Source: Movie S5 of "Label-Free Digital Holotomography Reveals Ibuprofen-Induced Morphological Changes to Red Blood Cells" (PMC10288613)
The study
The authors use label-free digital holotomographic microscopy, which maps refractive index in 3D, to film living human red blood cells while ibuprofen solutions of different concentrations (0.25 to 3 mM) are added.

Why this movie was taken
It follows one cell closely at the lowest dose, 0.25 mM. The cell is from a healthy donor's finger-prick blood, diluted in PBS and left to settle in a dish at 25 °C. According to the methods, the drug is added about 40 s after recording starts. There is no stain: the red object is a computed surface fitted to the refractive-index data, so its colour and shading are not a fluorescent signal. Single panel. Tomograms were taken every 2 s for 20 min, though only about half of the movie's frames are distinct. Clock (min:s) at lower right, 00:00 to 20:00. Scale bar 2 µm.

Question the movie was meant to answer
Does the shape or surface of a single red blood cell change after this dose of ibuprofen, and if so how, when and for how long?

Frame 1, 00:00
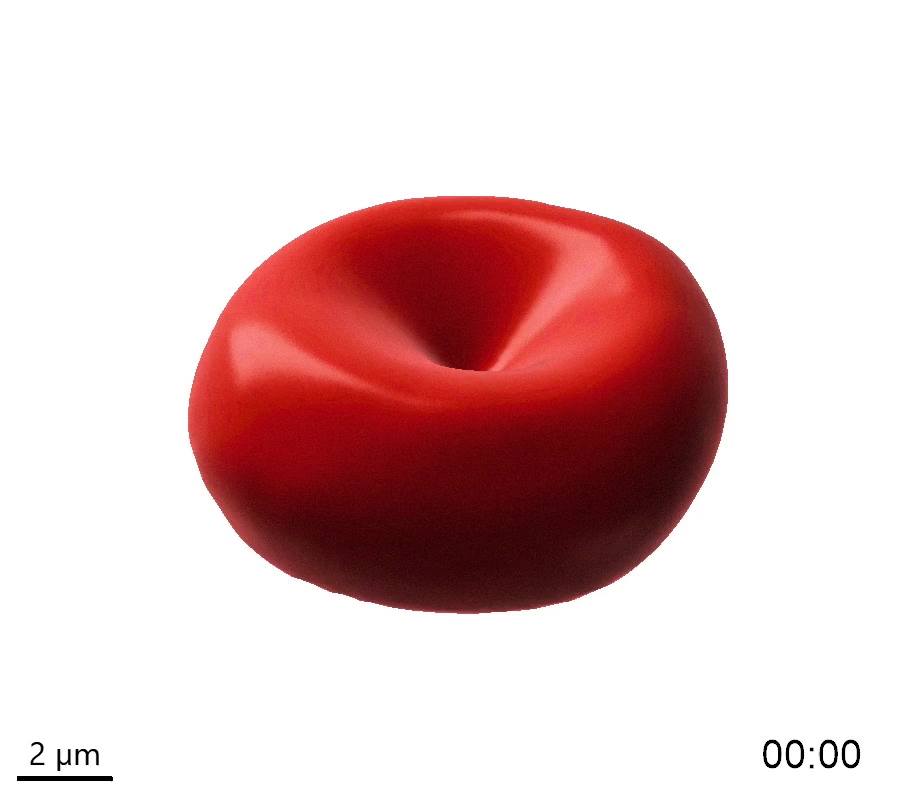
This is a single human red blood cell, a bag of concentrated haemoglobin with no nucleus or organelles. Its shape is set by a lipid bilayer anchored through band 3-ankyrin and junctional complexes to an elastic spectrin-actin network. The cell has more membrane than its volume needs, and that excess lets it rest as a biconcave disc and deform through capillaries. The shape is also a sensitive balance between the two bilayer leaflets: in the bilayer-couple model, established in other work, molecules that expand the outer leaflet push the membrane into outward bumps and spikes (echinocytes), while those that expand the inner leaflet favour cupping (stomatocytes). Ibuprofen is amphiphilic and mostly anionic at neutral pH, so it would be expected to favour the outer leaflet; whether 0.25 mM is enough is what this movie tests.

At 00:00, before the drug, the cell is a resting discocyte, with a thick, smooth, rounded rim around one deep central dimple and no spicules. Its outline is slightly uneven, within normal variation for a settled cell. The opposite face is hidden, so a second dimple is assumed, and the funnel-like depth could partly reflect surface fitting and viewing angle. This smooth rim is the baseline for later comparison.

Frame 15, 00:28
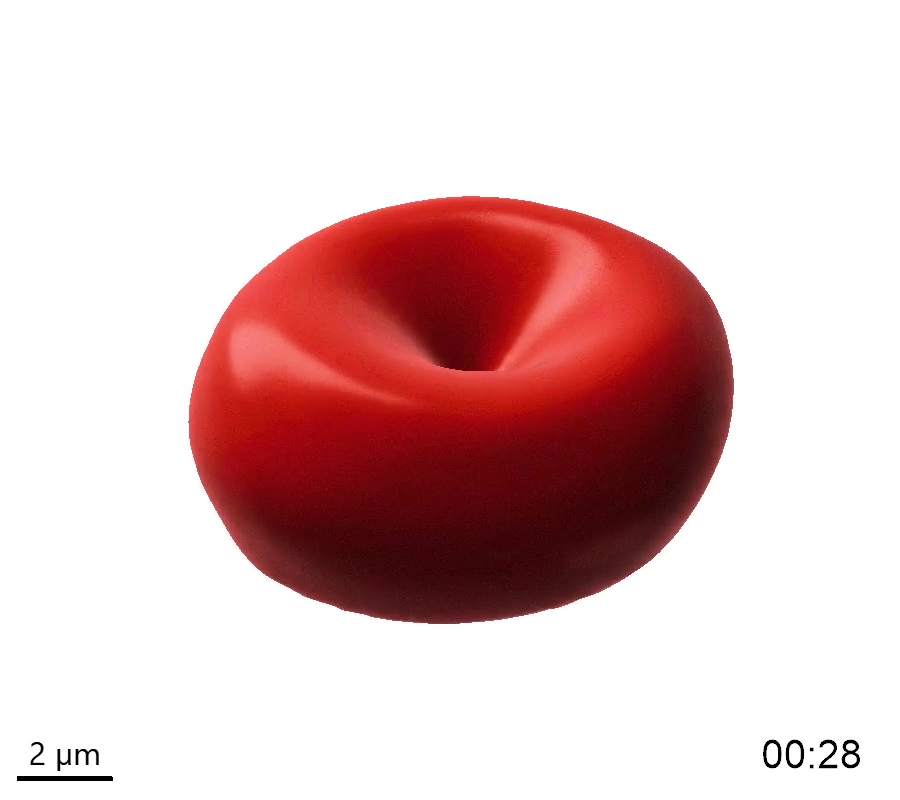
The cell is still holding its resting discocyte shape, as expected about 12 s before the stated drug addition. The dimple stays deep and central, the rim stays thick and smooth, and no bump or spicule appears. This means the spectrin network and bilayer are near mechanical balance, and that settling in PBS and being imaged have not by themselves started an echinocytic change so far.

The rim's outline does shift slightly from one time point to the next, by roughly 1 to 2% of the cell's width, mostly along its lower edge and without building toward a new shape. That is about 0.1 µm if the cell is 7.3 µm across, as this same cell measures in the companion field recording; the bar drawn here would make it about 11 µm, too wide for a human red cell, so relative sizes are safer. Living red cells do flicker, through thermal motion and perhaps ATP-dependent activity, whose role is debated (PMC3416845), but this is typically tens of nanometres and much faster than 2 s sampling can follow. Slight rocking of the cell or variation in surface fitting probably contributes too. These wobbles set the noise level: a drug effect must exceed them and persist.

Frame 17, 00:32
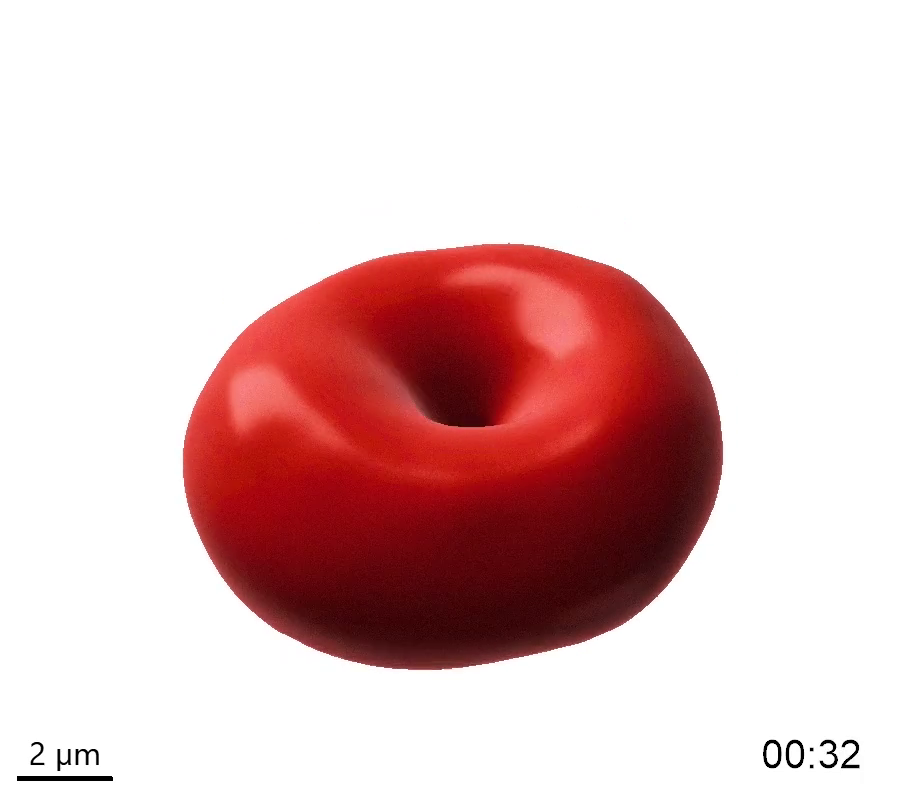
The cell has been displaced almost bodily, by about 9% of its width within 4 s, while remaining a discocyte. Its rim and dimple travel together, and its apparent width and height change by only about 1%, so this is mainly movement of the whole cell rather than membrane remodelling. In the companion field recording, all ten complete cells move together by only about 0.16 µm in the plane of the dish at this moment, so most of the jump seen here is probably vertical and shared by the whole dish. A settled red cell has no motility machinery; a jolt or focus shift as the drug is pipetted in, slightly before the nominal 40 s, fits better than a push on this cell alone.

The far rim is now slightly flattened, with a gentle shoulder beside it, and the dimple's inner wall curves differently. Slight tilting or brief elastic bending of the spectrin-supported membrane could explain this. No spicules have formed, so nothing yet indicates ibuprofen entering the bilayer; whether the uneven rim relaxes or persists will help tell.

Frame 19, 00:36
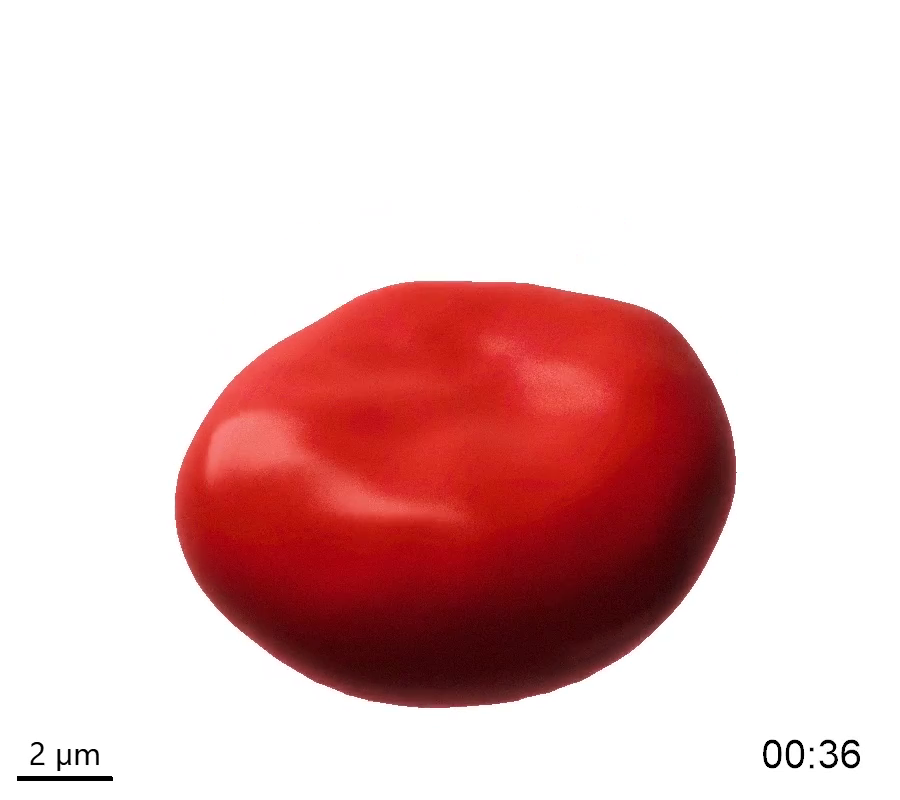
The cell has abruptly lost its biconcave form: within 4 s the deep dimple has given way to a broad, shallow, gently uneven hollow. The far rim's shoulders have become more pronounced instead of relaxing, and the cell looks about 4% wider. This far exceeds the earlier wobble. In the companion field recording of the same cell, the centre's refractive-index signal rises while the rim's falls, so cytoplasm has probably moved from rim to centre as the upper membrane rose, though the fitted surface may exaggerate the change where the centre is thin.

The timing fits arrival of the solution slightly before the nominal 40 s. Ibuprofen entering the outer leaflet could act within seconds, and a flattened dimple with an irregular contour would resemble an early echinocytic stage, but no spicules are present. The cell has also moved a further 6% of its width in the same direction as before, so flow or tilting may add to the change. But all ten complete cells in that field broaden in the same interval, which points to a cause shared across the dish. Rapid water entry through aquaporin-1 is another possibility, but volume is not measured.

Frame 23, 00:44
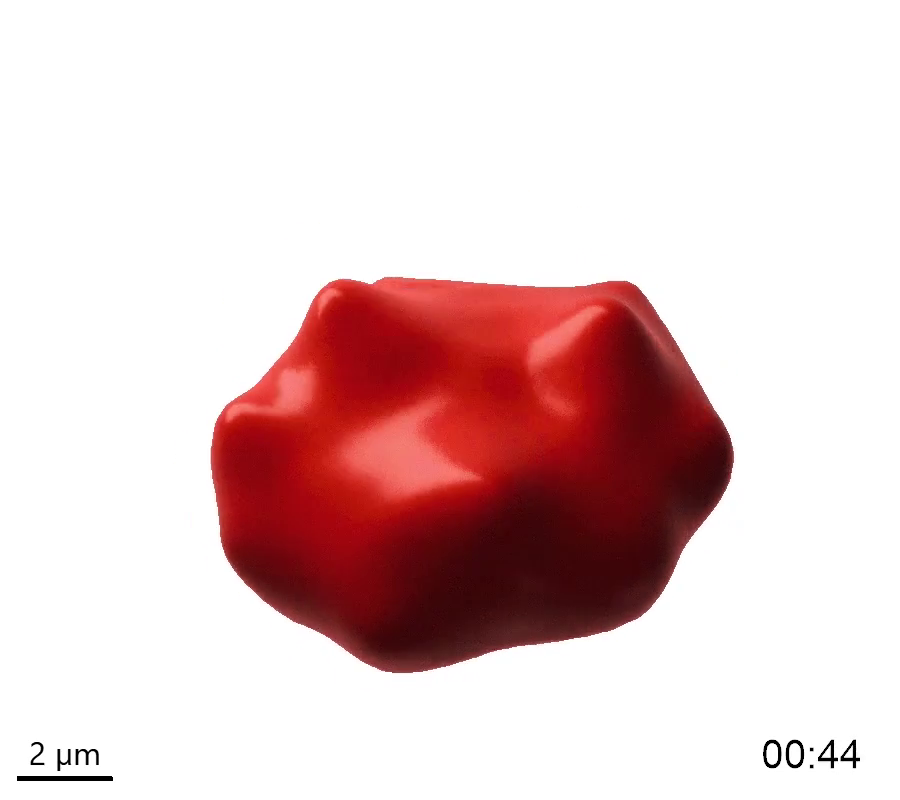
The red cell is crenating: within 8 s it has gone from a flattened disc to a bumpy, echinocyte-like cell. The rim became angular and scalloped first, by 00:40, while the upper face stayed fairly smooth. By 00:44 blunt projections also rise from that face with hollows between them, and the outline is about 7% narrower and shorter as the rim draws in.

Several separate outward bumps are hard to explain by tilt or flow, and swelling would smooth the surface, so the dimple loss at 00:36 now looks more like the first step of this change. Ibuprofen probably entered the outer leaflet faster than it could cross to the inner one, making the bilayer bend outward. In mechanical models, the stretched spectrin network resists sharp budding, which would keep the bumps broad and spaced. Shrinkage from a locally hypertonic or pH-altered solution could also crenate the cell, though 0.25 mM drug itself adds negligible osmolarity; this movie has no vehicle control.

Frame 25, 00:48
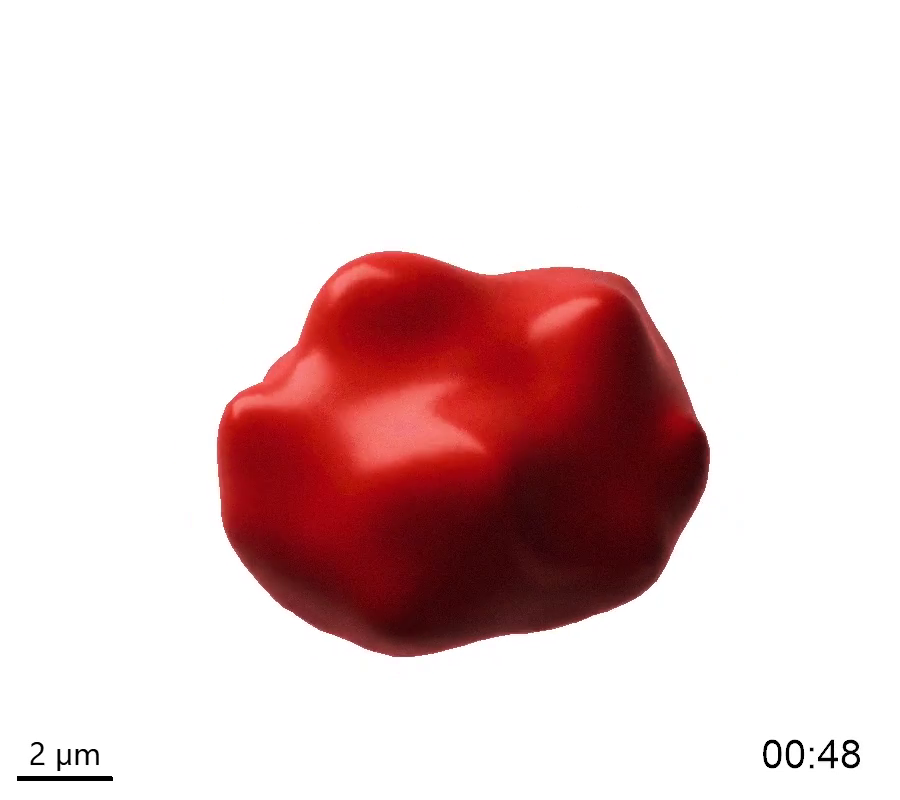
The red cell is continuing to crenate, and its body is becoming more compact while most of its bumps stay in place. Over 4 s the outline narrows by about 6% (roughly 0.4 µm, above the earlier wobble) and becomes slightly taller. The main projections can be followed from one moment to the next: the far one swells from a narrow peak into a broad dome, and the one on the side rim becomes more distinct, while the near lower edge smooths a little.

This persistence weakens passing flow as the cause and fits continued excess area in the outer leaflet, probably from ibuprofen. The cell is moving from a bumpy disc toward a rounder echinocyte, with bumps probably holding the membrane area the flat disc once used. Broadening rather than sharpening suggests that spectrin elasticity still limits curvature, though surface fitting also blunts fine tips. The compaction is not just tilt, because the cell's plan-view diameter also falls by about 4% in the companion field recording. Water loss remains possible because volume is not measured.

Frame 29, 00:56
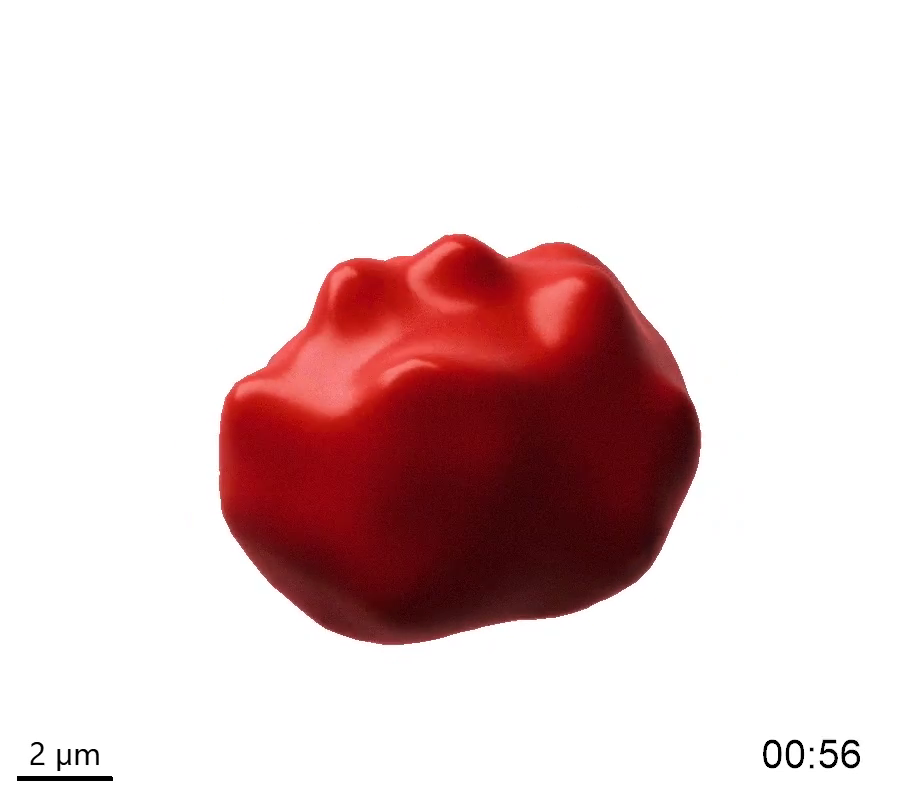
The red cell is moving further into the echinocyte sequence, now by dividing its surface into smaller, more tightly curved bumps rather than by drawing in. The broad far dome starts to split by 00:52, and by 00:56 it is two separate knobs roughly a fifth of the cell's width apart with a saddle between them. The neighbouring projection becomes narrower, and a new crest rises on the upper face with a hollow behind it. The outline is only about 2% narrower, close to the earlier wobble, and the bump on the side rim flattens, so remodelling is uneven.

The broadening noted at 00:48 was therefore a passing stage, not a settled limit. More, smaller bumps are what the bilayer-couple model predicts if outer-leaflet excess is still growing, probably as ibuprofen continues to insert, while spectrin stretch keeps the knobs blunt. Slight tilting could reveal parts of the far knobs, but it would not easily split one dome. Water loss remains possible.

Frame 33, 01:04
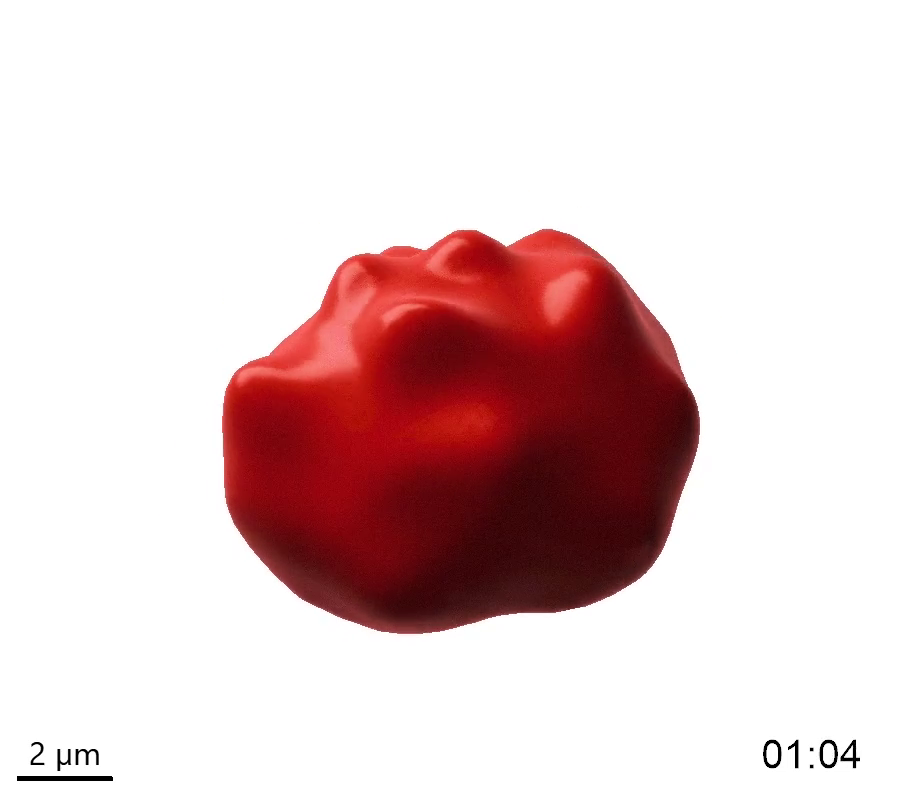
The red cell is now spreading crenation onto its near flank, which had stayed fairly smooth. The low crest noted on the upper face at 00:56 grows through 01:00 into a distinct rounded knob by 01:04, and its top rises by nearly a tenth of the cell's width in this view. A hollow forms on the flank beneath it, with a ledge below that. The neighbouring knobs move only about 1 to 3% of the cell's width, so tilting alone would not explain this, although a slight roll may be exposing the small extra bump among the far knobs.

The outline changes by less than about 2%, so the early drawing-in has nearly stopped while bumps keep forming. That suggests local redistribution of membrane, with outward knobs paired with inward hollows. It fits continuing outer-leaflet excess, probably from ibuprofen, with the spectrin network keeping the new knob broad. Further water loss seems less necessary for this step, but volume is not measured. No reversal is visible yet.

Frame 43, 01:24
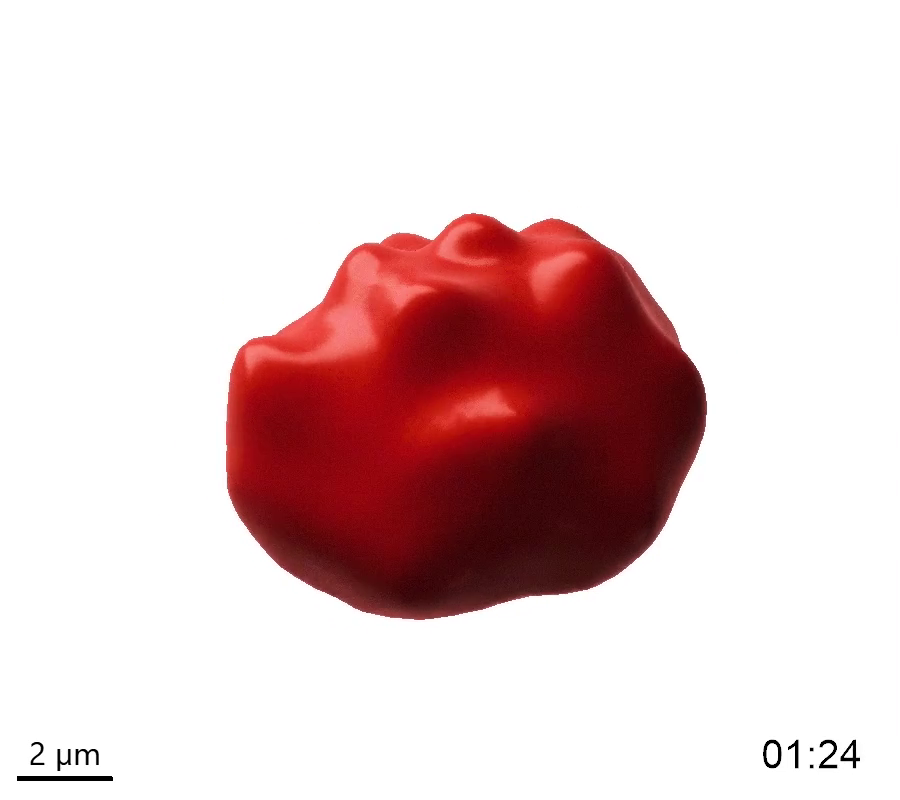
The red cell is slowing down: over 20 s it keeps its echinocyte-like pattern and makes only one clear local addition. The ledge on the near flank, below the knob that rose by 01:04, softens briefly around 01:12. By 01:20 it has sharpened into a crest above a deeper hollow, and this holds at 01:24. Crenation is therefore still creeping down the flank, while the membrane below stays broadly smooth.

The upper-face knob flattens, recovers and partly flattens again, so its changes look like fluctuation rather than growth. The cell drifts by about 3% of its width with its bumps, and its outline ends within 1% of where it began, which gives no sign of further shrinkage, although volume is not measured.

The slowdown suggests that ibuprofen's net outer-leaflet excess is now rising more slowly, or that spectrin stretch is balancing it; the movie cannot separate these. Because the knobs persist, any drug crossing to the inner leaflet has not yet visibly reversed the shape.

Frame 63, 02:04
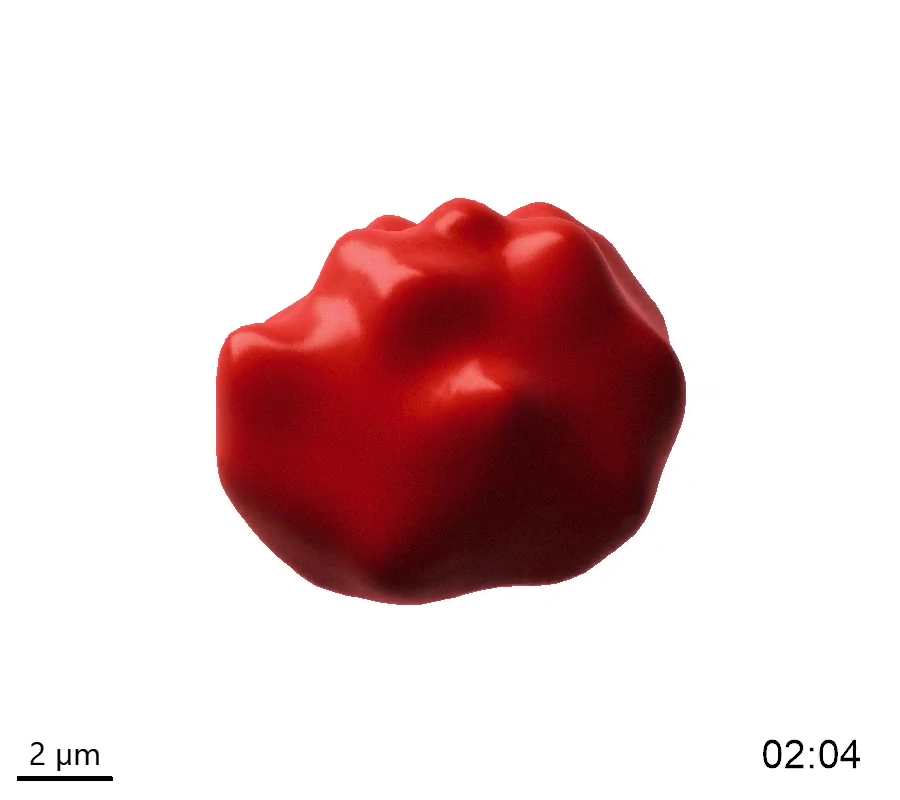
The red cell is holding a near-stable crenated state while it makes small local rearrangements, with no sign of returning to a disc or rounding into a sphere. Over 40 s the main knobs keep their neighbours, and the outline keeps its width until 02:00.

Between 02:00 and 02:04 the cell steps aside by about 0.3 µm and looks about 1 to 2% narrower. All ten complete cells in the companion field recording make the same step together, and this cell's plan-view area does not change, so the step is a shift of the dish or stage and not drift or shrinkage of the cell.

The clearest lasting change is on the upper face beside the side rim. By 01:44 two neighbouring rises have blended into one broader shoulder, and the small bump next to them has become more distinct, and both persist to 02:04. The near-flank crest looks more pointed at 01:52 and 02:04 but softens between, so its sharpening is not yet secure.

Membrane is therefore probably being shared between adjacent bumps rather than new ones being added. This fits a near balance between ibuprofen's outer-leaflet expansion and spectrin elasticity, without a visible effect from drug crossing inward.

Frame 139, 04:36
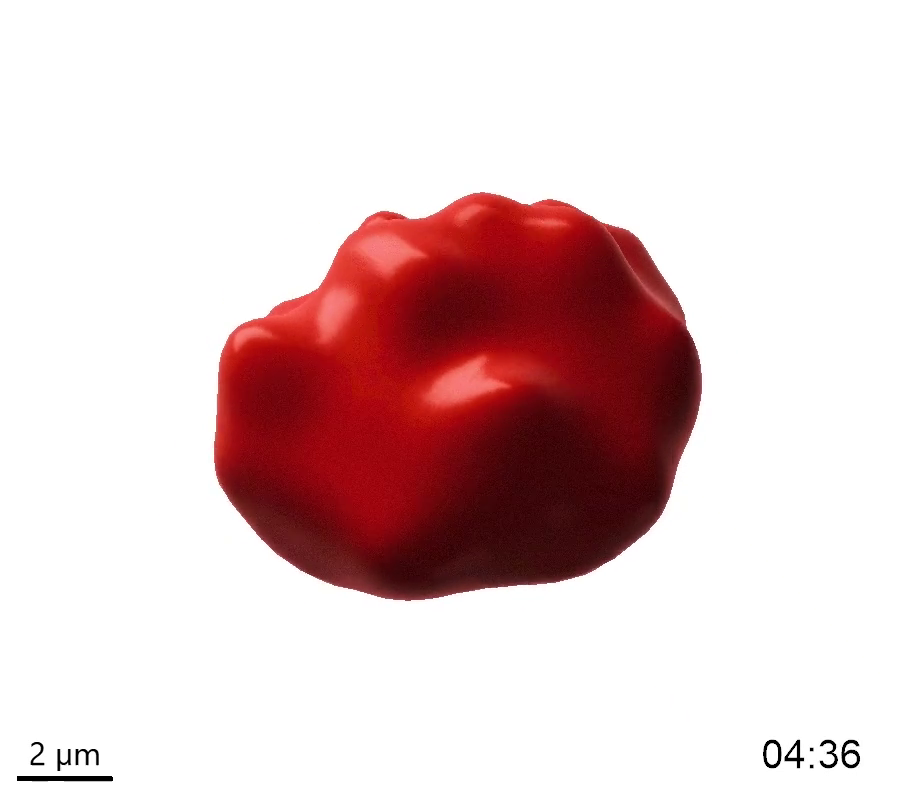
The red cell stays crenated for another two and a half minutes, but it is beginning to spread. The outline widens by about 4%, mostly after 03:20, while its apparent height is unchanged, and small bumps emerge at both far edges. A slight roll could contribute, but the same cell's plan-view area in the companion field recording also grows by about 5% from 02:04, and one side of it becomes thinner, so at least part of the widening is real. That is an early sign that the tight drawing-in is easing; it does not show swelling, because thickness falls there as area rises.

The bumps keep their neighbours. The far-side knob on the upper face fades and returns repeatedly between 03:44 and 04:36, and its low, broad look at 04:36 is one of these passing states. The near-flank crest, whose sharpening was uncertain at 02:04, persists and becomes a fuller, more continuous ridge.

Membrane is probably shifting between neighbouring bumps as the spectrin network yields locally. Some ibuprofen crossing to the inner leaflet could be starting to ease the outer-leaflet excess, but the knobs persist and no central dimple is visible, so there is no clear recovery.

